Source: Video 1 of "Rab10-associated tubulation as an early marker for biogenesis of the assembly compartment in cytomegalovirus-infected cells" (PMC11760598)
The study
The authors infect mouse fibroblast lines with murine cytomegalovirus (MCMV) and ask how the cell's endosomal membranes are reorganised in the early phase of infection, using Rab10, a small GTPase that acts on endosomal membranes.

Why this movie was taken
To follow Rab10 in one living infected cell over hours. NIH 3T3 cells with doxycycline-inducible wild-type EGFP-Rab10 were induced for 24 h, then infected with Δm138-MCMV (lacking the viral Fc-receptor gene m138; MOI 10). Right: label-free holotomography (refractive index, grey). Centre: EGFP-Rab10 epifluorescence (green). Left: overlay. Refractive index was recorded every 2.5 min and fluorescence every 5 min; the movie's 133 frames fit about 5 min per frame. The printed clock (h:m) runs from 06:00 to 17:00, matching hours post-infection. Scale bar 10 µm.

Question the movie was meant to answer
Does the distribution, area or brightness of EGFP-Rab10 change during early infection, and if so where and when, and does the cell's appearance change?

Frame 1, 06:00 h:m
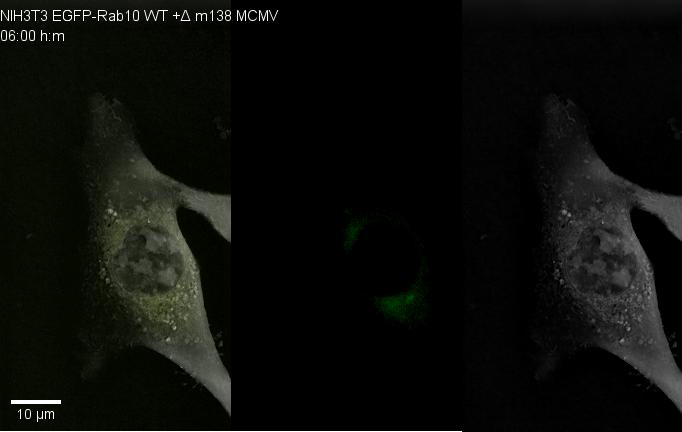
This is a living NIH 3T3 mouse fibroblast, infected with MCMV for six hours by the clock and induced to make EGFP-Rab10. Rab10 is a switch: in other cells, its GTP-bound form sits on endosomal and trans-Golgi membranes and recruits effectors that shape recycling tubules and carriers, while its GDP-bound form is extracted into the cytosol. Bright EGFP therefore mainly reports where Rab10 has gathered on membranes. From other work, MCMV is in its early phase from 2 to 16 hours, before viral DNA synthesis (PMC6288171), so the experiment probes whether the virus redirects endosomal traffic ahead of virion assembly.

The cell is spread and attached, with long processes and an intact nucleus, and a denser neighbouring cell touches its upper flank. The nucleus holds large, irregular refractile masses, probably nucleoli and dense chromatin. Small refractile granules, likely lipid droplets and lysosomes, crowd around it. Rab10 is faint and restricted: its main pool forms a cap against one side of the nucleus, within the granule-rich cytoplasm, with a smaller patch on the opposite flank and almost none visible in the nucleus or processes. This resembles a pericentriolar recycling or Golgi-associated pool, though no marker confirms it. In fixed cells at this hour, infected fibroblasts range from no Rab10 aggregate to an expanded one, and uninfected cells have very little juxtanuclear Rab10 (PMC7516400). With no uninfected time point, the frame cannot show whether infection has already changed this pattern; it is the baseline for what follows.

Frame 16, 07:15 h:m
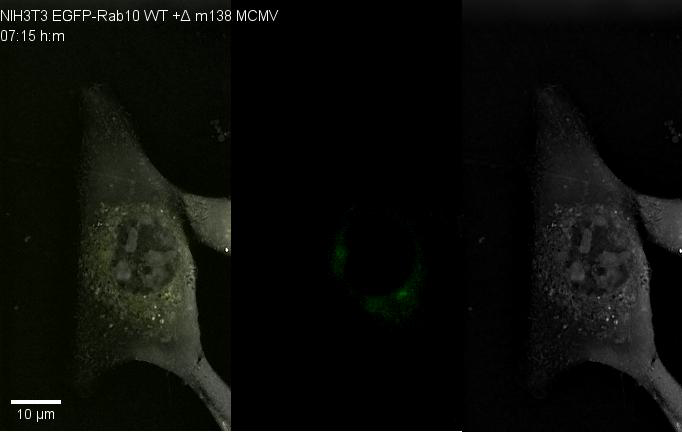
Rab10 is being rearranged on its juxtanuclear membranes without a net build-up: its total signal stays level to 07:15. The main cap keeps its small bright focus against the nuclear edge but becomes patchier and is drawn along the nuclear border. The flank patch slides toward the middle of its side of the nucleus and tightens, its peak rising slightly. This fits carriers moving and clustering, probably along microtubules, rather than more Rab10 on the membranes.

The nucleus meanwhile turns through roughly a right angle between 06:00 and about 06:40, carrying its refractile masses round, and then largely stops. Rotation of the nucleus is known from 3T3 and other cells, where a role for dynein has been proposed (PMC6922317). The flank Rab10 patch drifts the opposite way, so it is not simply carried by the nucleus. The fibroblast itself looks broader and less refractile, probably flatter.

A dark gap opens between the fibroblast and its upper neighbour by about 06:10. From about 06:40 a fine cleft crosses the lower process, so its denser outer part may belong to another cell pressed against it. Infected NIH 3T3 cells can begin to part from their neighbours as early as 6 hours (PMC5686157), but without an uninfected control none of this can be assigned to MCMV.

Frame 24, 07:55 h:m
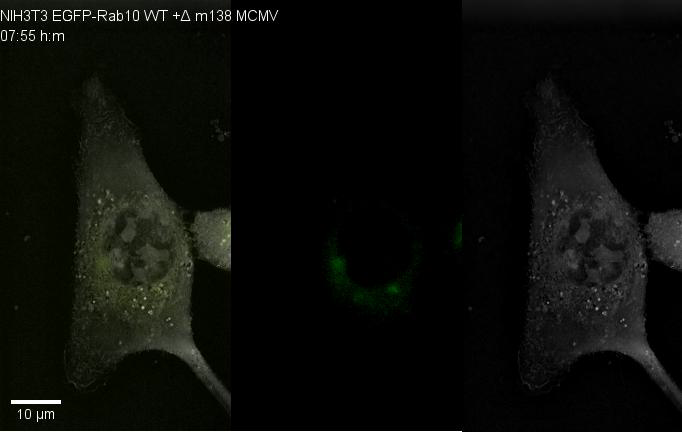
Rab10 membranes are joining into one crescent along the nucleus and have begun to brighten. By about 07:35 a faint bridge links the flank patch with the main cap; by 07:55 the flank pool holds a compact focus to match the one in the cap. The flank focus brightens by roughly half and the cell's total visible Rab10 signal by about a third, so this is the first net rise. Recruitment or rising EGFP-Rab10 expression could cause it, and so could clustering of membranes that were each too dim to show, probably by microtubule motors. It may be an early step toward a larger compartment, but that is a guess.

The fibroblast is also motile: its free corner and upper tip throw up membrane ruffles, probably actin-driven, while its lower process thins. The nucleus shifts about 2 µm toward the upper end, its internal masses largely keeping their arrangement.

The neighbouring cell draws back, leaving fine strands, probably retraction fibres. Other work describes infected NIH 3T3 cells detaching from neighbours and forming short retraction fibres in this period (PMC5686157). Rab10 signal appears in the neighbour from about 07:30, most simply because its labelled membranes enter the field.

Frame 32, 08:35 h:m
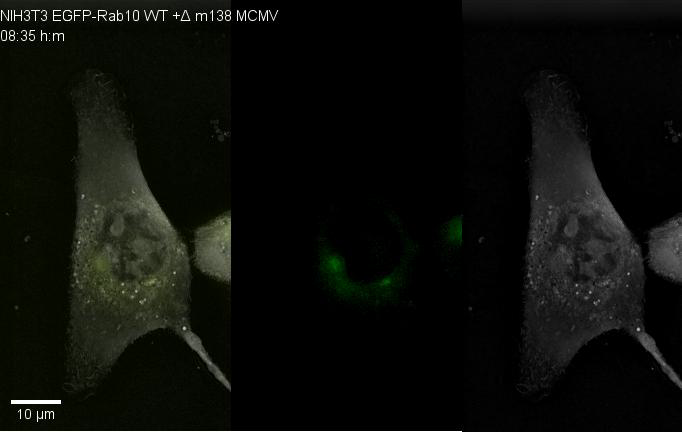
Rab10 membranes have consolidated into one continuous, broader crescent hugging the nucleus. The bridge seen earlier fills in, and the flank focus becomes the larger and brighter pool, most clearly by 08:30-08:35, while the cap focus stays small. The total perinuclear signal rises by more than a third in these 40 minutes and the flank takes a growing share, so local accumulation is real, through carriers gathering there or more Rab10 being recruited. Continued EGFP-Rab10 synthesis or a focal change could also contribute, especially as the neighbour's Rab10 signal grows too, although more of that cell's labelled region may simply have entered view.

The fibroblast is polarising along its long axis: its upper tip broadens into a ruffled, lamella-like end, while its lower process thins and the concave edge beside it is pulled in. A refractile granule in that process moves about 8 µm to the edge of the cell body in roughly 20 minutes. That is far slower than a sustained dynein run, so retraction probably carries it, perhaps with intermittent transport. Its passage indicates that the inner strip of the process is the fibroblast's own; the denser tail beside it ends abruptly at the cell edge and probably belongs to another cell. The nucleus remains intact.

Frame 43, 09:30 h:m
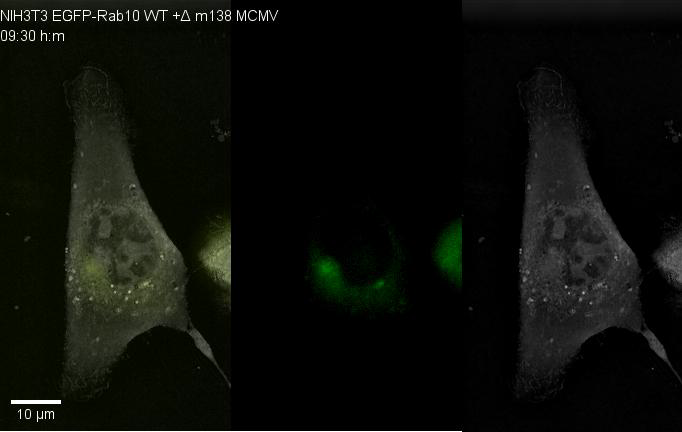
Rab10 continues to collect on the same juxtanuclear crescent, steadily rather than in a burst. The flank focus brightens by about a quarter, its surrounding haze thickens along the nuclear border, and the cap focus stays small. The whole perinuclear signal grows by about half, so the gain is not confined to the focus. The flank focus sits in a finely textured, granule-poor zone beside the nucleus, as a pericentriolar recycling or Golgi-associated pool might, though no marker confirms this. Recruitment, carrier clustering and continuing EGFP-Rab10 synthesis all remain possible.

From about 08:55, small low-refractive-index vacuoles appear along the fibroblast's side facing its neighbour, and a rimmed one lies above the nucleus by 09:30. They are probably fluid-filled macropinosomes or swollen endosomes, and show no clear Rab10 coat.

The upper tip spreads a thin, ruffle-edged lamella. The granule from the lower process passes into the cell body by about 09:00, while the dense tail rounds up into a swelling joined to the fibroblast only by a narrow neck, as expected if another cell is withdrawing its process.

The neighbour narrows and roughens after 09:10. Its Rab10 ring surrounds a dark nucleus at 09:05, fades at 09:10-09:20 and returns by 09:30. A cell that turns and shifts at the edge of view explains this more simply than a true rise in its Rab10.

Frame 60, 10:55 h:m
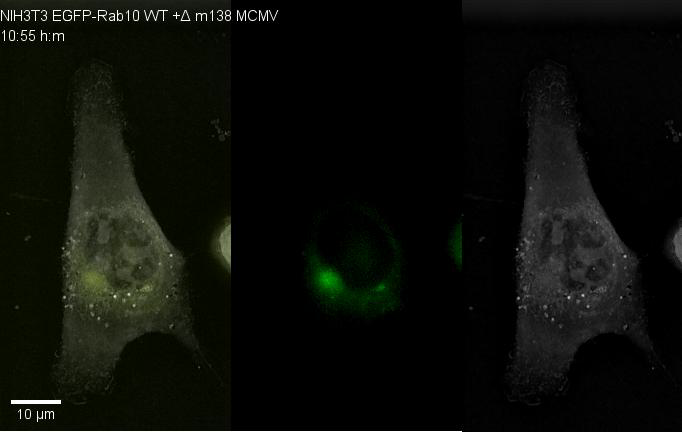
Rab10 keeps gathering on the same juxtanuclear compartment without a pause. The flank focus brightens by about 40% from 09:30 to 10:55, with little change in its width of about 4 µm, while the cap focus stays small. The total perinuclear signal rises in the same proportion, so the focus holds a steady share, near a third, and is no longer gaining at the expense of the rest. A growing supply of EGFP-Rab10, or recruitment across the whole compartment, therefore fits better than carriers moving from one part to another. A faint rim follows the rest of the nucleus and a weak haze appears over it, probably Rab10 above or below the nucleus, which epifluorescence does not separate. The neighbour cannot serve as a control because it is leaving the field.

The swelling beside the lower process slides away from the fibroblast and leaves the field by 10:10, trailing a thin thread, probably a retraction fibre between two parting cells. The fibroblast's corner then spreads along the thread. Its lower end broadens and ruffles while the upper tip quietens, so its polarity is not fixed.

The edge vacuoles are most prominent around 09:45-10:25 and then diminish, fitting transient macropinosomes. The nucleus stays intact.

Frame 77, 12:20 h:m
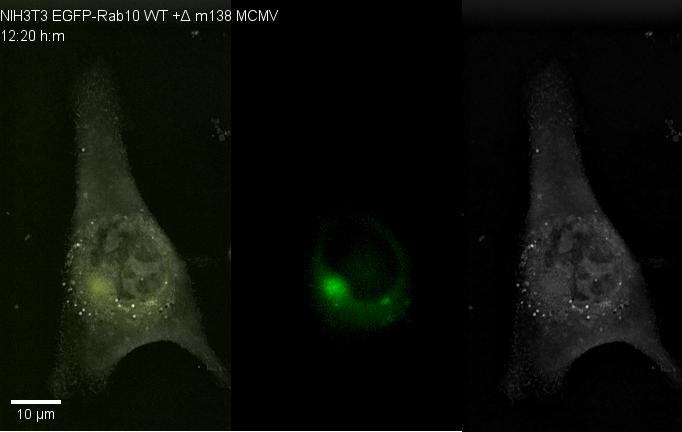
Rab10 keeps building, and the wider perinuclear pool now rises faster than the flank focus. The focus is about a fifth brighter by 12:20, rounder and only slightly larger, while the whole perinuclear signal rises by nearly half. The crescent and the faint rim, which now nearly encircles the nucleus, account for the difference, most clearly after about 11:40; the cap focus brightens only a little. A growing total EGFP-Rab10 pool, thicker perinuclear cytoplasm or recruitment to more membranes around the nucleus would each do this, alongside local clustering. The nucleus and flank focus shift together by about 2 µm toward the lower side, as expected if the compartment is tied to a nucleus-associated centrosome, though this remains unproven. Refractile granules border its smooth zone rather than fill it, so the Rab10 membranes appear distinct from most lysosomes or lipid droplets.

The fibroblast spreads the corner along the former thread into a broad process, leaving a smooth concave edge, probably actomyosin-tensioned between adhesions. Its opposite lower end loses ruffles and narrows, and the upper tip thins. The nucleus remains intact; the neighbour has almost left.

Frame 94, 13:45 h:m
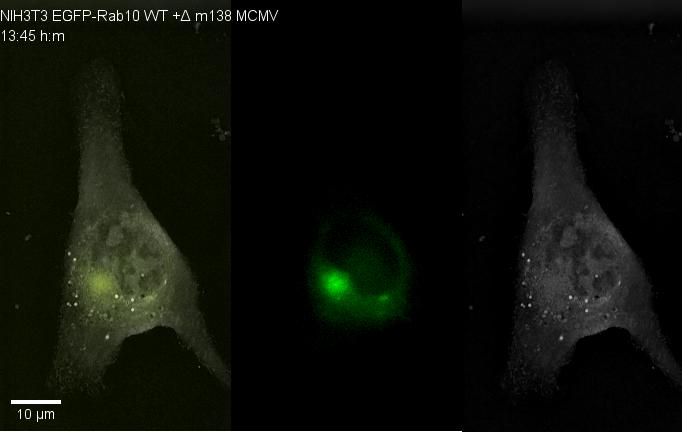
Rab10 accumulation continues without slowing. The flank focus stays against the same side of the nucleus, about a fifth brighter by 13:45 and slightly broader, and is not yet at the display limit. The whole perinuclear signal again rises by almost half, the rim strengthens, and the haze over the nucleus roughly doubles. The cap focus stays small. Rab10 thus keeps building on one stable compartment even as the cell changes shape, which suggests that tethering, probably around the centrosome, maintains it while supply or recruitment feeds it. Because the surroundings gain faster than the focus, more total EGFP-Rab10 or deeper perinuclear cytoplasm probably contributes.

The refractile granules thin out along the nuclear border, and several remain, with small low-index vacuoles, in the cytoplasm below the nucleus. Outward transport or a focal shift could explain this; none shows an obvious Rab10 coat.

The fibroblast's concave edge moves about 2–3 µm toward the nucleus and changes from a smooth arch to a more angular notch, while the adjoining process and upper arm slim, consistent with actomyosin contraction between persistent adhesions. The nuclear masses change little and the nucleus remains intact.

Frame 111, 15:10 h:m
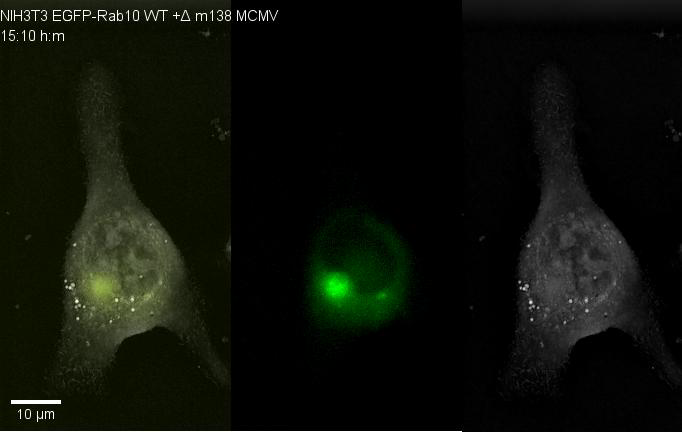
Rab10 is still accumulating on the same juxtanuclear compartment. The flank focus grows into a rounder, more uniformly bright body about 5 µm across by 15:10, without leaving its side of the nucleus. Its centre reaches the display limit from about 14:40, so its peak can no longer be followed, but its bright area goes on expanding and the whole perinuclear signal rises by more than a third. The crescent and the haze over the nucleus brighten by a similar proportion; the cap focus stays small. Carriers packing around a fixed organising site, probably the centrosome, would explain the round focus. The rise everywhere around the nucleus also needs more Rab10 in view.

The fibroblast gathers its body around the nucleus: the flank beside the Rab10 focus bulges outward, the base of the upper arm narrows to a neck, and the processes grow thinner and less refractile. Its outline shrinks by nearly a tenth as the perinuclear region becomes more refractile, so actomyosin contraction with weakening spread is likely. In other work MCMV rounds NIH 3T3 cells through its M25 gene, beginning as early as 6 hours (PMC5686157), so early viral rounding is possible but unproven here. Thicker perinuclear cytoplasm could itself raise the crescent's signal.

Refractile granules collect near the cell edge outside the Rab10 zone, remaining distinct from it, and the low-index vacuoles below the nucleus become fewer. The nucleus stays intact, its masses largely keeping their arrangement.

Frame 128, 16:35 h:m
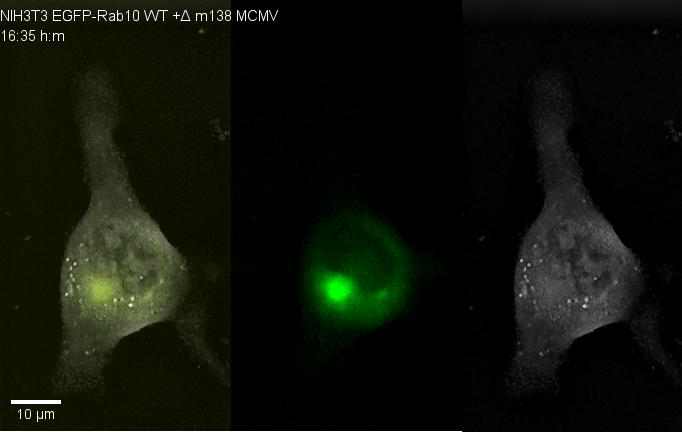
Rab10 keeps accumulating on the same juxtanuclear compartment rather than moving elsewhere. The flank focus holds its place beside the nucleus while the cell reshapes around it. Its saturated centre hides the peak, but its bright area is about 40% larger by 16:35 and its outline broader and less round. The crescent and the total perinuclear signal both rise by about a third, and the cap focus stands out less because the crescent brightens around it. Recruitment, rising EGFP-Rab10 expression and thicker cytoplasm around the nucleus could each contribute, and the movie does not separate them.

The fibroblast withdraws its spread, mostly after about 15:50. Cytoplasm leaves the process on the former thread, reducing it to a faint strand, and the flank above it rounds into a shoulder with a thin, probably ruffling veil. The concave edge flattens into an oblique line, and the upper arm narrows behind a blunt tip. Actomyosin contraction with weakening adhesion fits; viral rounding remains possible but untested.

Refractile granules bunch at the edge beside the focus around 15:40–15:50, then disperse into a loose arc, consistent with continuing motor-driven transport outside the Rab10 zone. The nucleus stays intact.

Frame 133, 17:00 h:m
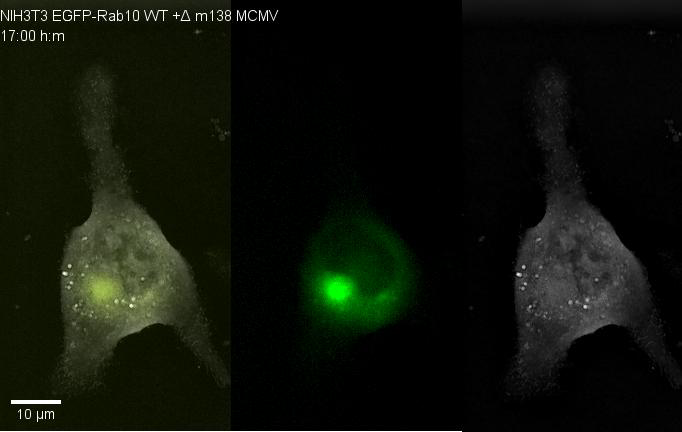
Rab10 ends the movie still rising on the juxtanuclear compartment where it accumulated: in the last 25 minutes the total perinuclear signal gains nearly a tenth, and the bright area of the flank focus widens a little further. Over the whole recording, Rab10 went from a patchy cap to a compact focus within a broad crescent. Brightness was level until about 07:20 and then climbed without a plateau, to many times its starting value; the focus only appears to level off because it saturates the display from about 14:40. The focus took a growing share until about 10:00, and later the whole perinuclear pool grew faster. This supports clustering at a stable, perhaps centrosomal, site, followed by continued growth from recruitment, EGFP-Rab10 synthesis or thickening cytoplasm. Without an uninfected control, MCMV cannot be named as the cause.

The fibroblast partly reverses its withdrawal, which weakens my suggestion of viral rounding. From about 16:50 the rounded shoulder flows into the strand below it, widening it into a tapered process, and the oblique edge becomes an arch again, probably through renewed protrusion between surviving adhesions. At the same time the opposite edge pulls into a sharp notch at the base of the upper arm, so contraction continues there. Refractile granules regroup along the flank outside the Rab10 focus, so transport continues, and the nucleus remains intact.

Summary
Rab10 in its GTP-bound form gathers on endosomal and trans-Golgi membranes, so bright EGFP mainly marks membranes that hold it. In this infected fibroblast, Rab10 began at 06:00 as a dim cap on one side of the nucleus with a smaller patch on the opposite flank. The two joined by a faint bridge at about 07:35 and formed a continuous crescent by 08:35, in which the flank patch became the main pool. Total signal was level until about 07:20 and then rose to the end without a plateau. The focus was about 4 µm across at 10:55 and 5 µm at 15:10; its centre saturates the display from about 14:40, which hides its later rise, while its bright area, the crescent and the perinuclear haze go on growing. Clustering at a fixed, perhaps centrosomal, site is likely in the first hours. Later the whole perinuclear pool rises faster than the focus, so more total EGFP-Rab10, wider recruitment or thicker cytoplasm probably contributes.

The fibroblast stayed alive and motile. Its nucleus rotated early, other cells drew away from it, and it ruffled, formed vacuoles transiently (about 08:55–10:25), spread a new process, gathered around its nucleus, withdrew after 15:50 and partly re-spread from 16:50. Its nucleus stayed intact.

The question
Distribution, area and brightness of EGFP-Rab10 all change, in the cytoplasm beside the nucleus. The signal moves from two weak pools (06:00) to a crescent (08:35), then to a dominant juxtanuclear focus. The area above one fixed display level grows from about 5 µm² at 06:00 to 67 µm² at 12:20 and more than 230 µm² at 17:00. The change in pattern is mostly complete by about 10:00; the change in brightness and area continues throughout. The cell changes shape repeatedly: it contracts around the nucleus late, but re-spreading argues against simple progressive rounding.

The place and growth fit the Rab10-rich inner compartment that MCMV builds in fixed cells, where uninfected cells have very little juxtanuclear Rab10 (PMC7516400). This movie alone answers the infection question only partly. It has no uninfected or pre-infection comparison, and the companion movies of this study also show only infected cells. Doxycycline-driven expression may still be rising, and epifluorescence cannot separate membrane recruitment from thicker cytoplasm. The dark display floor also hides the dimmest early Rab10, so the fold change is approximate.

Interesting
First, refractile granules stay out of the core of the Rab10 focus, which occupies a smooth, finely textured zone, and many form a loose arc around it (15:10, 17:00). The growing compartment may exclude lysosomes or lipid droplets. I am fairly sure of the exclusion and unsure of the cause. Lysosome and lipid dyes, with centrosome and Golgi markers and brief nocodazole, would test it.

Second, a small Rab10 focus persists at the lower nuclear border from 06:00 to 17:00, on a patch of textured, refractile cytoplasm. It brightens, but much less than the main pool, and stays separate from it. It could be a distinct Rab10 membrane domain. Its persistence is clear, its identity a guess. FRAP, recycling-endosome and ER markers, and correlative electron microscopy could identify it.

Third, the nucleus turns through roughly a right angle between 06:00 and about 06:40, before Rab10 builds up, while the flank Rab10 patch drifts the opposite way. I am confident of the rotation. It could help to set the side on which the compartment forms, or be ordinary behaviour of 3T3 cells, in which nuclear rotation is known. Centrosome and nuclear labels in mock-infected and infected cells would decide.

